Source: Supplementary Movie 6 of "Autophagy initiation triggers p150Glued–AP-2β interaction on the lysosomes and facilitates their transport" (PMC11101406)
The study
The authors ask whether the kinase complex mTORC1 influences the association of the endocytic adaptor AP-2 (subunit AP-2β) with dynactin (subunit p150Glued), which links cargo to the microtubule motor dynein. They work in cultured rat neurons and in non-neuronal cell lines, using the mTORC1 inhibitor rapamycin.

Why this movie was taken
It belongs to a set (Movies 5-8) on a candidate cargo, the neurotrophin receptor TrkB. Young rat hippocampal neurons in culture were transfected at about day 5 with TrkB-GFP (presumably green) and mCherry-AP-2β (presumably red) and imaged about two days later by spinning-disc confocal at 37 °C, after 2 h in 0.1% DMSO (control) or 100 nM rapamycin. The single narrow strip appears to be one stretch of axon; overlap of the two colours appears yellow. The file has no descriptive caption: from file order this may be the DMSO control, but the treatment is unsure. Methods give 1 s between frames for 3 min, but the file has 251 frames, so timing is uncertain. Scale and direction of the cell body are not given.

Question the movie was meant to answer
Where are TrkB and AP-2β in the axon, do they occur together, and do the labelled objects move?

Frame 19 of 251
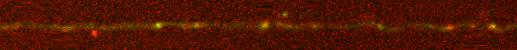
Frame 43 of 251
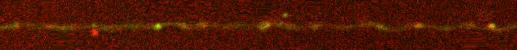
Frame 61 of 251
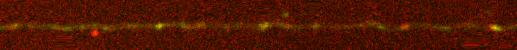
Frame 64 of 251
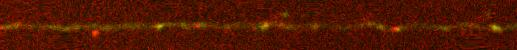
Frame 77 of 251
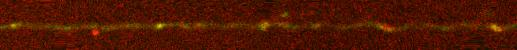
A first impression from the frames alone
One fixed AP-2β site is where several independent carriers pause or park. Seen: an AP-2β-rich spot lies here from the first frame. The fast TrkB carrier pauses on it at about 12. The second AP-2β-rich carrier slows over it at about 151-162. The TrkB organelle, arriving from the soma side, settles there by about 179 and stays to the end. Inference: this may be a local docking or exchange site, such as an endocytic hotspot, presynaptic-like site, microtubule end or organelle obstacle, instead of each pause being random. The notes treat the pauses separately. With few carriers, chance is not excluded.

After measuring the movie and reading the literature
Three moving cargoes slow at one axon spot
Three moving packets slowed or parked at one fixed bright spot in this nerve fibre, but a nearby spot drew just as many, a faint packet ran straight past, and counted pauses were no more common at fixed spots than chance allows.

Tests that came out against the claim come first. The claim that one fixed AP-2beta spot is a shared stopping place needs the pauses to cluster there beyond chance, and needs carriers not to pass freely. Discrete pauses fell within 4 px of any fixed spot in 12 of 23 cases, with 9.8 expected (P=0.24). Three carriers sharing some place happens by shuffling with P=0.06 to 0.26. The spot at 158 px drew three carriers, as many as the named spot at 199 px. A faint, fast, outward TrkB streak crossed 199 px with no measurable delay: its two sides extrapolate to within about a frame of each other. The marker tests that could name the site (synapse, clathrin, organelle, microtubule end) cannot be run on this file.

What is seen is as the first reader described. The AP-2-rich spot does not move. A TrkB carrier heading to the cell body brakes from 6-8 px/frame and creeps across the spot and just beyond it for about 15 frames. An AP-2-rich carrier halves its speed over it, but comes to rest at the next fixed spot, 15 px on. A TrkB organelle moving outward parks there from about frame 171. The last two meet between the spots around frames 160-165, so they are not clearly independent.

One measurement favours a weak, general preference for fixed spots. Time spent per position correlates with a map of fixed signal from which the six tracked carriers were masked (r=0.18, p about 0.02). It loses significance when either of two TrkB tracks is left out, and three of six tracks show no preference. The rapamycin strip is similar and borderline (p=0.06, four tracks). Two p150/AP-2 strips show carriers joining and leaving static spots, judged only by eye.

The source paper shows this field, strip and kymograph as its DMSO example (Fig. S1F-H), including the meeting and parking, but discusses only object numbers. Stops of TrkB amphisomes at boutons are published (PMC6884526), as are stationary axonal AP-2 puncta at synapses (PMC5385568) and pauses at fixed microtubule ends with many passers (PMC7873188).

So the events are real, in one axon. That this spot is special is not supported, and the cause of each pause is untested. Ordinary stop-and-go transport, perhaps with a mild bias to fixed spots, is enough.

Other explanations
1. This site is a true shared docking or exchange site: about 0.12. For: three visits in both directions. Against: the tests above and the passing streak.
2. Weak preference for many fixed sites in general (synapse-like AP-2 puncta, as in PMC5385568): about 0.4, overlapping with the best explanation. For: p about 0.02 in the dwell correlation, stepwise stops of carrier 1 at 199, 158, 129 and 57. Against: the pause-event test is null.
3. Meeting or obstruction: carrier 2 and the TrkB organelle meet at x about 195, frames 160-165, so two of the three visits may be one event. About 0.4 as a contributor; carrier 1's earlier stop is not explained by it.
4. Microtubule ends: fixed stops with some passers fit (PMC7873188); about 0.3, not testable here.
5. Bend or varicosity: the site lies on a gentle shoulder, 158 and 265 at bends; about 0.25, not tested.
6. Drift, splicing, display artefact: rejected. Bleed-through may raise red at the parked organelle, but the spot was red-rich before any arrival.

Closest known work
Nearest: PMC6884526 (opened in passages): TrkB amphisomes stop preferentially at single active, synaptotagmin-labelled boutons in hippocampal axons. Same: TrkB carriers stopping at particular axonal places. Differs: marked boutons, many axons.
PMC5385568 (opened in passages): >80% of stationary axonal AP-2 puncta at synapses; mobile AP-2 and TrkB/LC3 carriers. Passages read do not map pauses onto puncta.
PMC7873188 (opened in passages): C. elegans synaptic vesicle precursors pause at fixed microtubule ends, about 73% of retrograde ones pass; a stalled vesicle cannot be told from a microtubule end.
PMC6823667 (opened in passages): review, stationary cargo and actin-rich regions impede moving cargo. It cites Che et al. 2016 (PMC4695265), titled as cargos slowing when crossing stationary organelles; could not be opened.
Left as new: only the AP-2beta spot as the marked place in a DIV7 axon, in one axon and not above chance.

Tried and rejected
Drift and splicing: absent. Uniqueness of 199: rejected. Pause events clustering at fixed sites: not shown, 12 of 23, P=0.24. This detector requires <0.6 px/frame for >=4 frames; it does find the visible parks (158, 178, 187, 200) but misses creeping or short stops such as carrier 1 at 129 and 57, so power is limited. Dwell correlation: weakly positive but fails when either of two TrkB tracks is left out. Tracks used hand-placed waypoints. AP-2 removal by carrier 1: site red 40.8+/-1.8 before, 44.0+/-2.3 during, 35.6+/-1.4 after; small, once only, not claimed. MOESM5/6 brightness cross-correlation was about zero because the box missed the site; the match rests on visible events and Fig. S1F-H.

